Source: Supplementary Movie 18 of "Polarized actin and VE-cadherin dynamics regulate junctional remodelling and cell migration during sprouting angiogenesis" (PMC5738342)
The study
The authors examine how the actin cytoskeleton and the adhesion protein VE-cadherin behave at endothelial cell junctions as cells change shape and migrate, in mouse and rat retinas, flat cultures and a 3D sprouting model.

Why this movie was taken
It follows cell division within a lumen-forming sprout. Human umbilical vein endothelial cells (HUVEC) were grown on micro-carrier beads in fibrin gel, in medium with VEGF and with fibroblasts seeded on top. Green is EGFP-p20, a tagged part of the ARP2/3 complex, which builds branched actin; not all cells express it. No inhibitor is mentioned. After a title card, the left panel shows a 3D reconstruction of the sprouts and the right panel a 4D (3D over time) recording labelled as cell division. Scale bars 20 µm. The printed clock is hh:mm and reads 03:08 at the end; the frame interval is not stated. The meaning of the white arrow is not stated.

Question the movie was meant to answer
Where is EGFP-p20 found in a sprout cell over the course of division, and does this change?

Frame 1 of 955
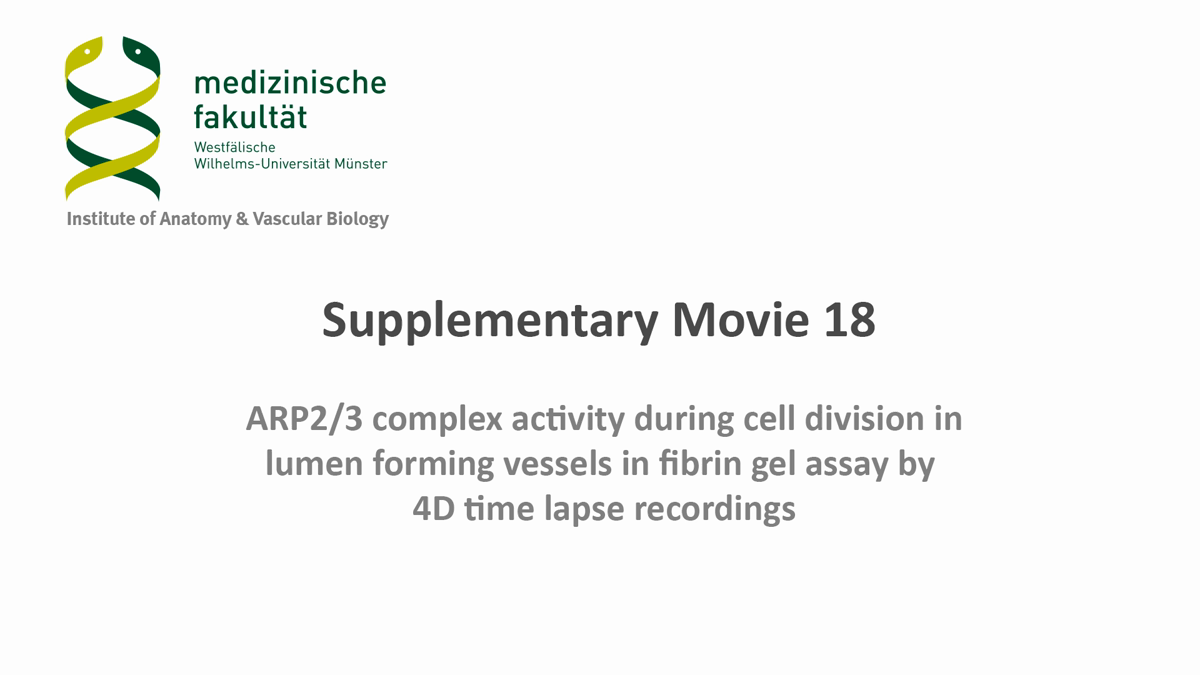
The system is a capillary-like sprout built by human umbilical vein endothelial cells, which leave a carrier bead and invade fibrin under VEGF and fibroblast-derived signals. Its cells have to migrate, hold on to one another through VE-cadherin junctions tied to actin, and open a shared lumen. Some must also divide without breaking the tube. ARP2/3 serves this remodelling by nucleating new actin branches on existing filaments, which pushes membrane outward in lamellipodia and, in flat endothelial cultures, in small protrusions at junctions.

Division puts that machinery under strain. In other cultured cells, entry into mitosis dismantles most protrusions and builds a stiff, contractile cortex; a formin- and myosin-driven ring then cleaves the cell, and the daughters respread, often with ARP2/3-dependent lamellipodia. The experiment asks whether EGFP-p20 follows such a sequence in a sprout cell still attached to its neighbours. The reporter shows where the complex is and where it concentrates; enrichment at an edge suggests branched actin assembly but does not measure nucleation, even though the card speaks of "activity". Non-expressing neighbours will be invisible in this channel.

This frame is only the title card, so the state of the cells cannot yet be judged.

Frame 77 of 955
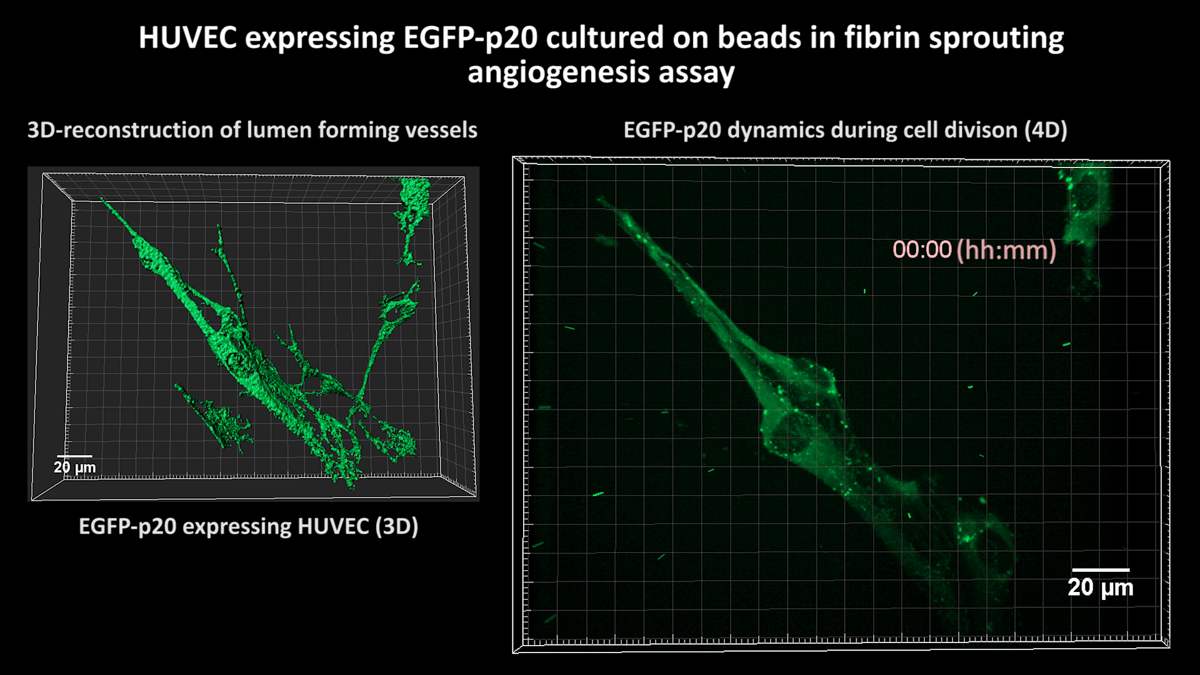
At clock zero, the sprout's cells appear to be in interphase: they are stretched along the sprout axis and anchored in the fibrin, and none has clearly rounded up. One cell narrows from a broad body into a process roughly 100 µm long that ends in a thin tip, the shape of an invading cell pulling on matrix. A second labelled cell runs close beside it, and the two separate near their cell bodies. That gap could be lumen, matrix or an unlabelled neighbour; the reporter alone cannot tell.

EGFP-p20 is mostly diffuse in the cytoplasm, with a dimmer round area in the cell body that is probably the nucleus, as expected if much of the ARP2/3 complex is a soluble reserve. Scattered bright puncta may be branched actin on endosomes, where ARP2/3 acts in other cells, or reporter aggregates. No long, continuous edge enrichment stands out, which gives a baseline for division.

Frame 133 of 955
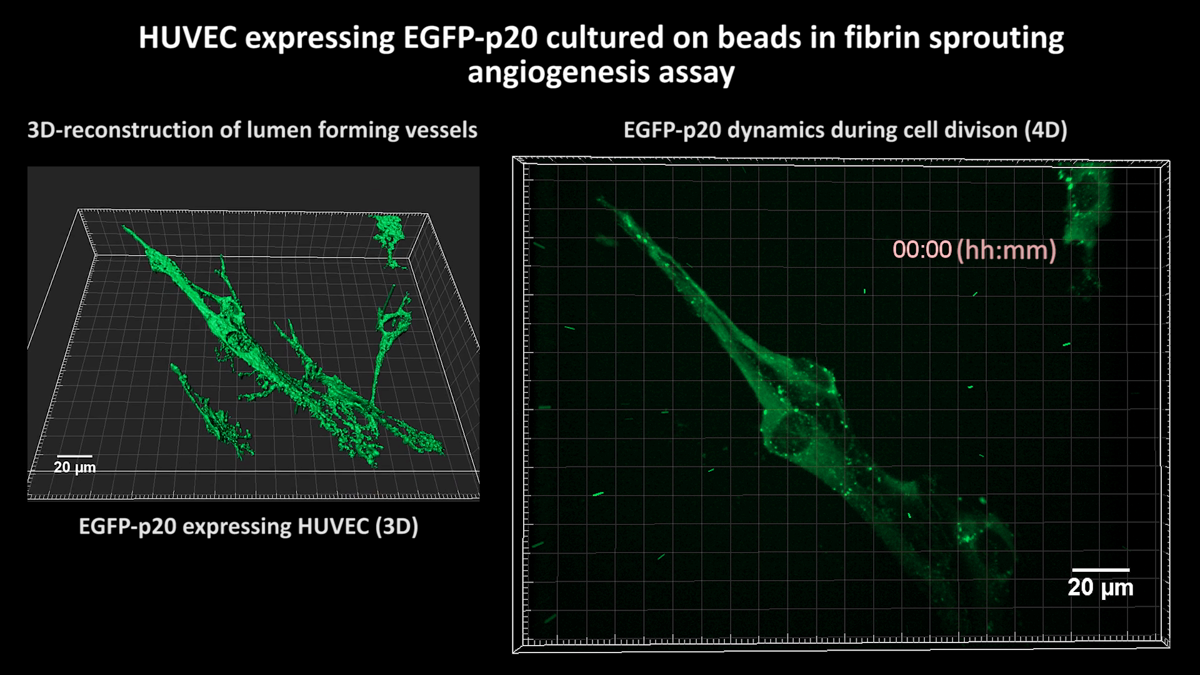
No biological time has passed: the clock stays at 00:00 and EGFP-p20 keeps the same distribution, so the cells are still at their interphase baseline. Only the viewing angle on the reconstruction changes, which adds information about sprout architecture.

Tilting the volume shows that the sprout cells reach into the fibrin in several directions. Thin processes branch off the main axis, and short ones on its underside come into view, probably exploratory or anchoring protrusions. Toward the broad end, the labelled surface splits into strands with gaps. This would fit thin endothelial walls around a lumen, but unlabelled cells in a mosaic sprout, or cytoplasm too dim for the surface threshold, would leave the same gaps. The hollow in the main cell body matches the dim probable nucleus, so it should not be read as lumen.

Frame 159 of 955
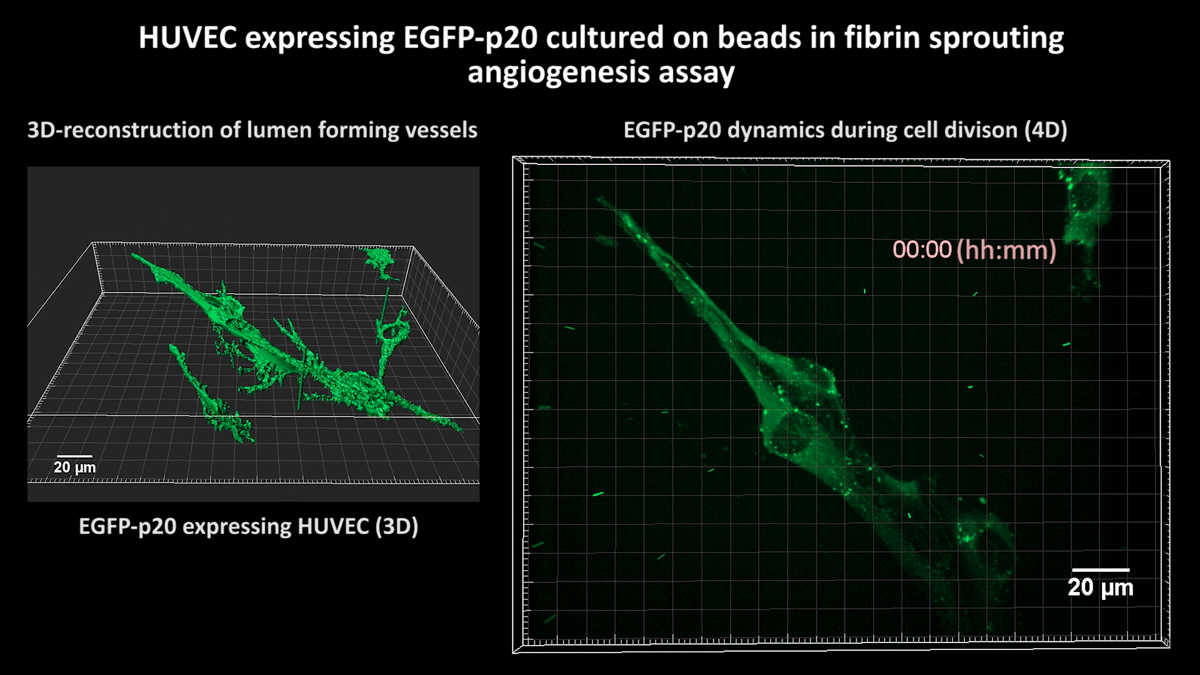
The sprout has not moved on in time: the clock still reads 00:00, EGFP-p20 keeps its diffuse and punctate pattern, and no cell has rounded up for division.

The lower viewing angle shows that the sprout has real depth. Below the main strand, the labelled cells extend a sheet-like flap with a ragged, branched margin, so some of the short underside processes noted earlier may be the edge of this broader extension rather than separate protrusions. It could be a thin cell wall curving around a lumen, or a lamella spreading into fibrin; a surface built from a mosaic cytoplasmic reporter cannot decide between them. Thin, straight spikes standing upright in the volume are probably bright specks stretched along the optical axis, so they should not be counted as filopodia. A nearby labelled cell keeps a long stalk and a ring-shaped body, whose hole may again be the dim nucleus.

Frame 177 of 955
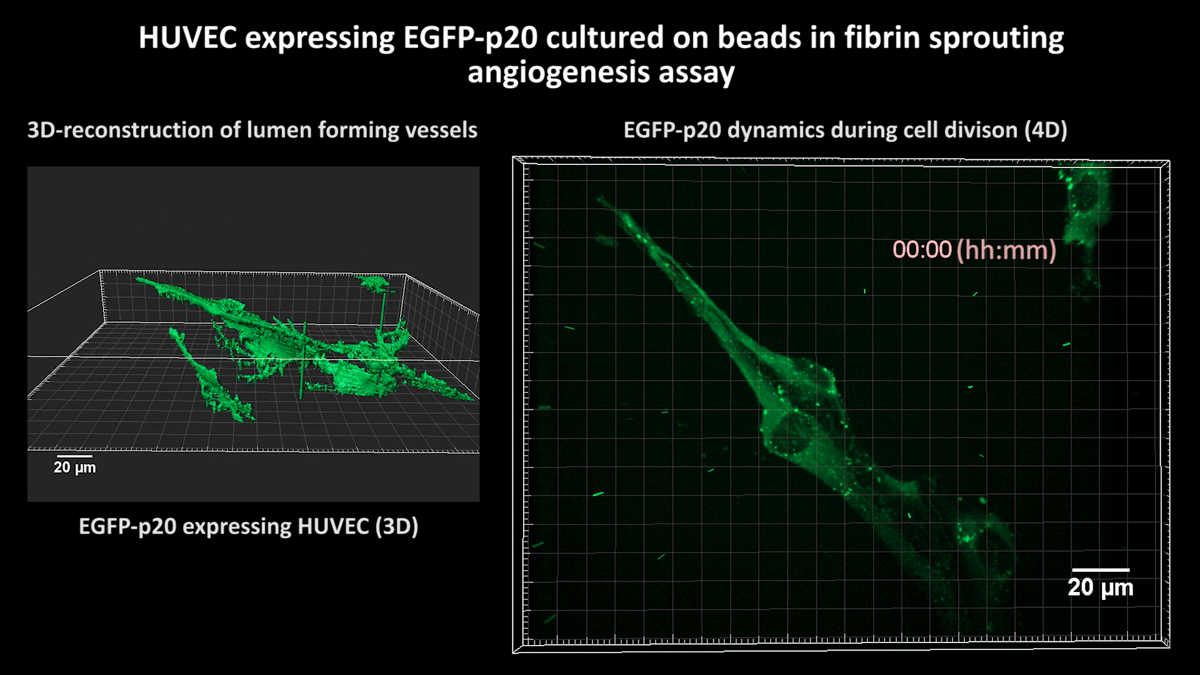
The sprout is still at its interphase baseline: the clock reads 00:00, EGFP-p20 remains diffuse with scattered puncta, and no cell has begun to round up.

A nearly side-on view now shows how the cells are arranged in depth. The long process runs along the upper side of the sprout, while two broad, convex masses bulge beneath it, one at mid-sprout and one toward the broad end. The flap described earlier therefore looks more like the curved underside of a cell than a flat lamella. Cells bowed outward in this way would fit a wall wrapping around an opening lumen, and in other sprouts lumen pressure does push endothelial walls outward. Thick cell bodies around their nuclei would look much the same, however, and blur along the optical axis exaggerates depth. No open channel can be traced through the sprout, so the lumen remains an inference.

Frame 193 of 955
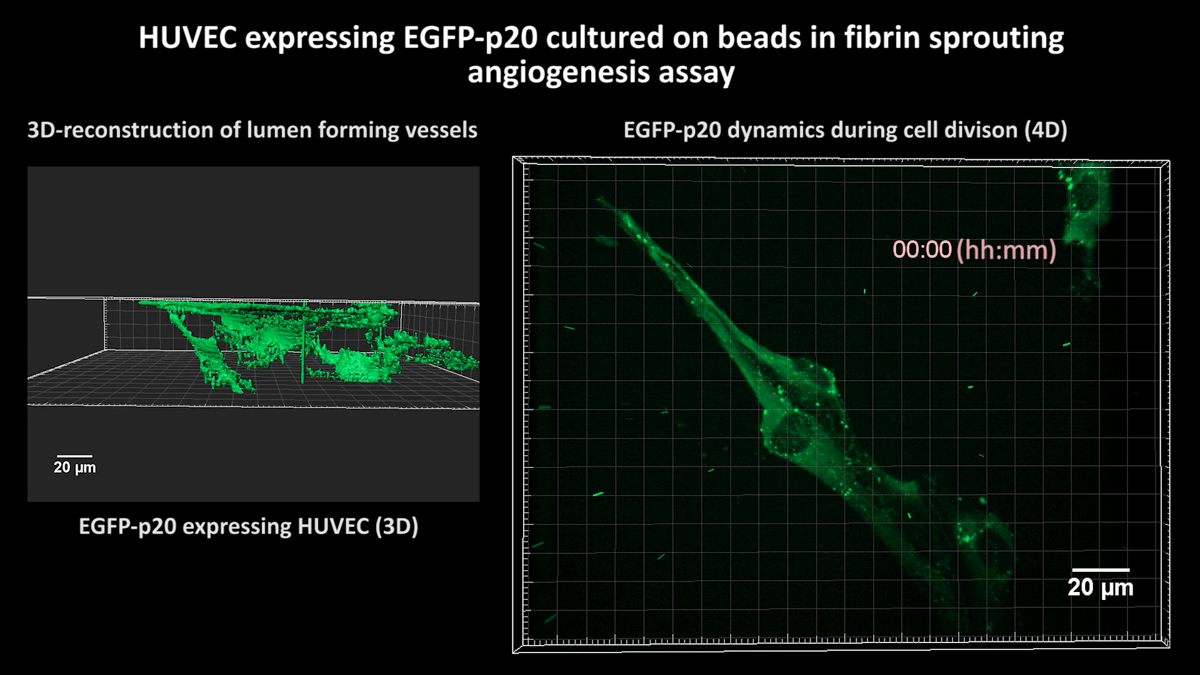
The sprout is still at its interphase baseline: the clock stays at 00:00, EGFP-p20 is still diffuse with puncta, and no cell has started to round up.

Seen edge-on, the sprout cells occupy two levels near the broad end. A thin upper layer continues from the long process, and a bowl-shaped mass lies beneath it, with an unlabelled space between. Opposing endothelial walls around an opening lumen would look like this, so the view strengthens the lumen reading somewhat. Still, an unlabelled neighbour or fibrin could fill the space, and its ends are not visibly closed. The upper layer lies flat against the top of the imaged volume, so the flatness may come from cropping and the sprout may continue above.

The separate stalked cell slants down through the gel, which shows that labelled cells extend through the fibrin at different depths rather than spreading in one plane.

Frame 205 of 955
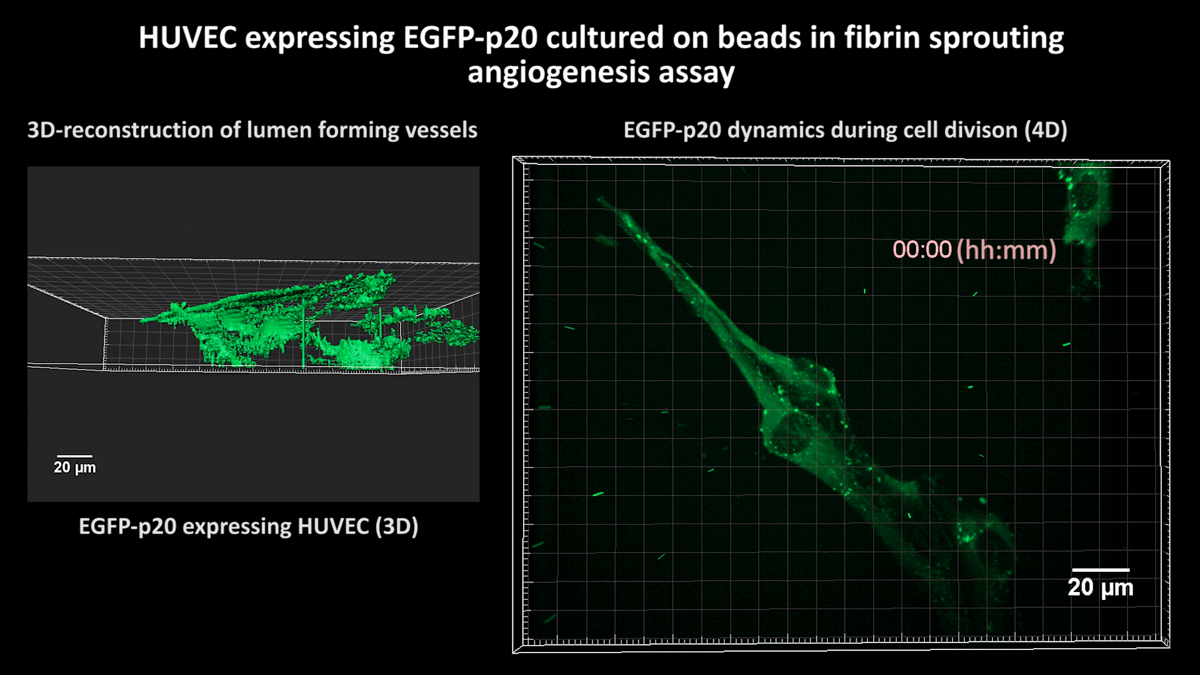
The sprout has not advanced: the clock still reads 00:00, EGFP-p20 remains diffuse with puncta, and no cell has rounded up.

As the viewpoint drops to look up from beneath, the upper layer separates into an elongated strand of cell that runs from the narrow tip and widens away from it. The strand meets the deeper cell mass near the tip, while toward the broad end an unlabelled space lies between them. The bowl-shaped mass there shows no clear labelled bridge to the strand. This weakens the earlier reading of two facing lumen walls, because some of their apparent stacking came from overlap in the edge-on view. They could still be parts of one tube wall completed by unlabelled or very thin cells, or they could be cell extensions diverging through fibrin. The strand still follows the top of the imaged volume, so cropping may hide cell material above it.

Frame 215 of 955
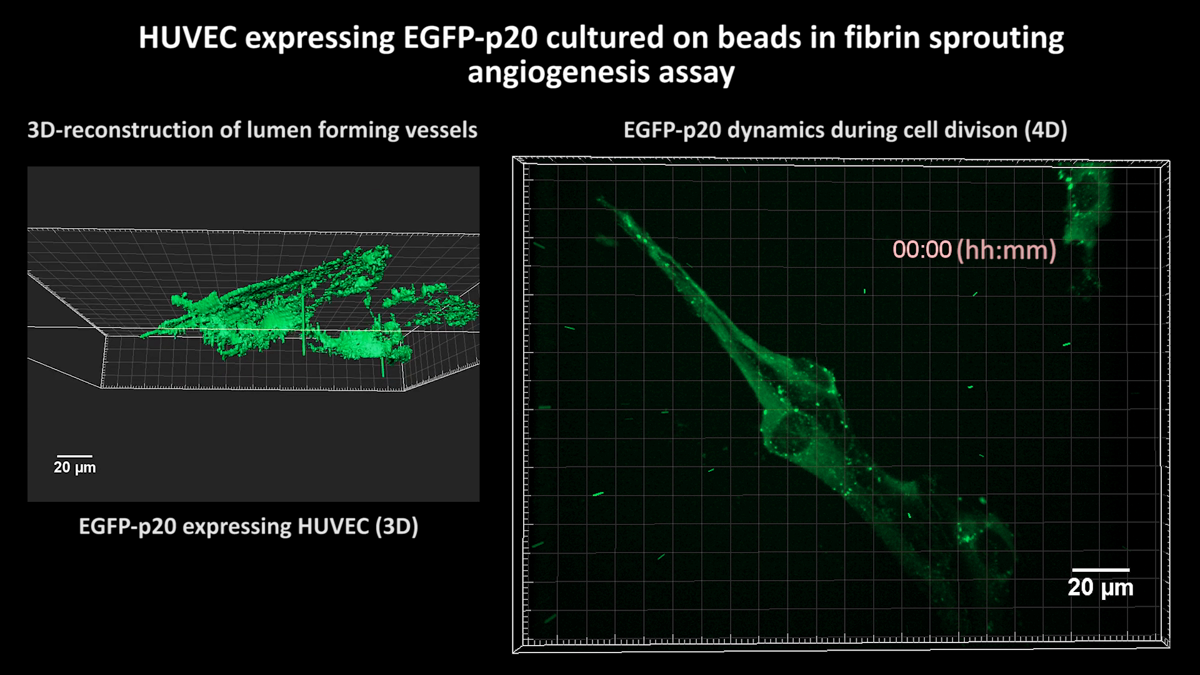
The sprout is still at its interphase baseline: the clock reads 00:00, EGFP-p20 stays diffuse with puncta, and no cell has rounded up.

Seen from further beneath, the mid-sprout cell mass stays joined to the elongated strand along much of its length, so these two probably belong to one cell body or to closely apposed neighbours. The bowl-shaped mass toward the broad end remains apart from both, with only small labelled fragments in the widening view between them. The strand's far end looks patchy and perforated. That would fit endothelium spread very thin, as lumen walls often are in other sprouts, but a dim cytoplasmic reporter falling below the surface threshold would give the same holes. The view therefore neither closes a tube nor rules one out: unlabelled cells could complete the wall, or fibrin could fill the gap.

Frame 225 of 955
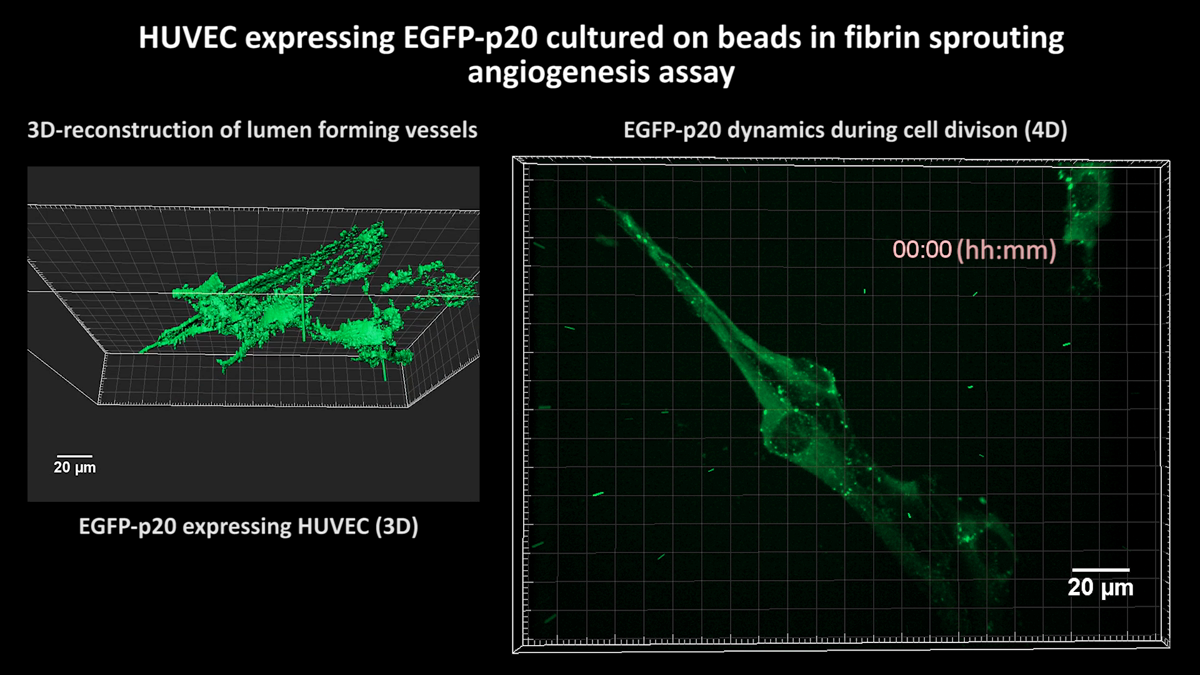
The sprout remains at its interphase baseline: the clock reads 00:00, EGFP-p20 is still diffuse with puncta, and no cell has rounded up.

Seen from further below, the mid-sprout cell mass puts out a distinct hooked process into the fibrin, with shorter projections around it. It probably anchors or explores the matrix, which supports the idea that some underside processes are real protrusions and not just the edge of a flap. The narrow end splits into more than one slender prong, so it may hold extensions of neighbouring cells running side by side rather than a single tip.

A thin, partly broken thread of labelled material now spans much of the gap between the perforated strand and the bowl-shaped mass, so those two look less separate than I described earlier. It could be a fine cell bridge or part of a very thin wall, but overlap along the line of sight remains possible, and no closed lumen can be traced.

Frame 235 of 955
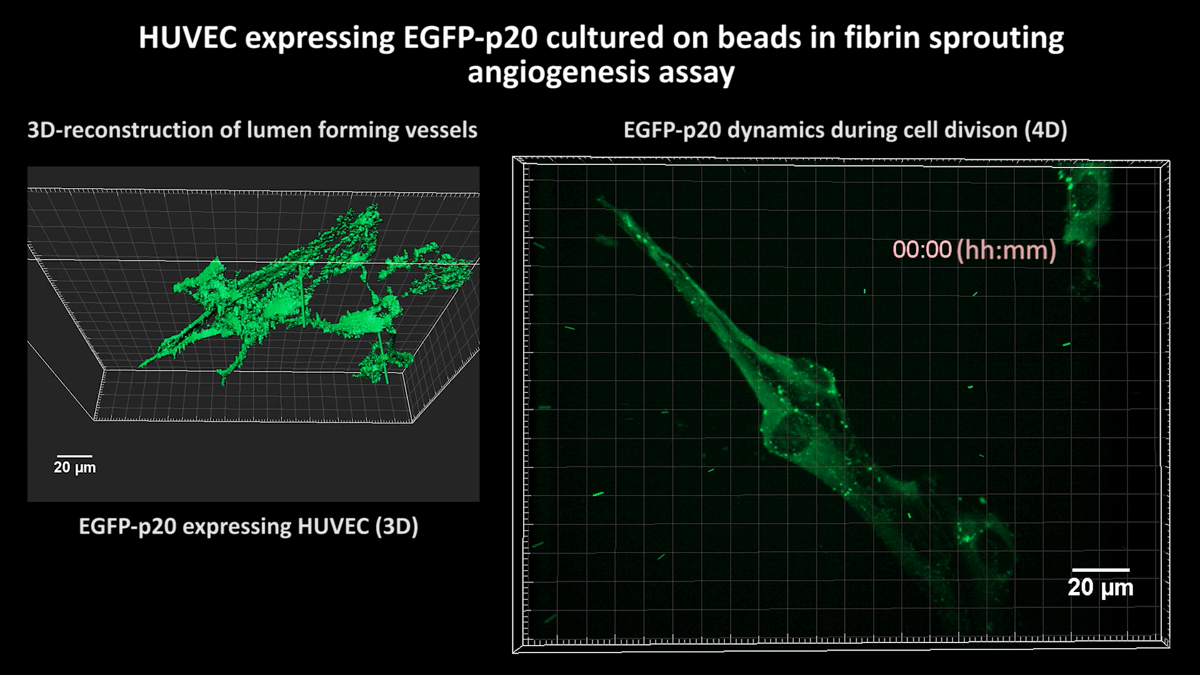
The sprout cells are still at their interphase baseline: the clock reads 00:00, EGFP-p20 stays diffuse with puncta, and no cell has rounded up.

As the reconstruction tilts further, the thin thread keeps joining the perforated strand to the bowl-shaped mass, which favours a real cell bridge over chance overlap. On its other side, the bowl-shaped mass sends a tapered arm toward the mid-sprout cell mass. Together, these labelled parts nearly encircle an unlabelled space. That could be a lumen seen through a partly labelled wall, but a fibrin-filled gap between cells that touch by processes would look the same. The ragged cluster below the bowl-shaped mass now looks largely separate, linked mainly by an upright spike that is probably optical stretch.

The two panels probably show the same sprout: seen from above, the reconstruction has the same thin tip, the same forked second cell, a hole where the nucleus lies and the same separate cell at the far corner. It also contains slender branches and deeper cells that the recording hardly shows, either because they are too dim or deep there or because it was taken at another time, which is not stated.

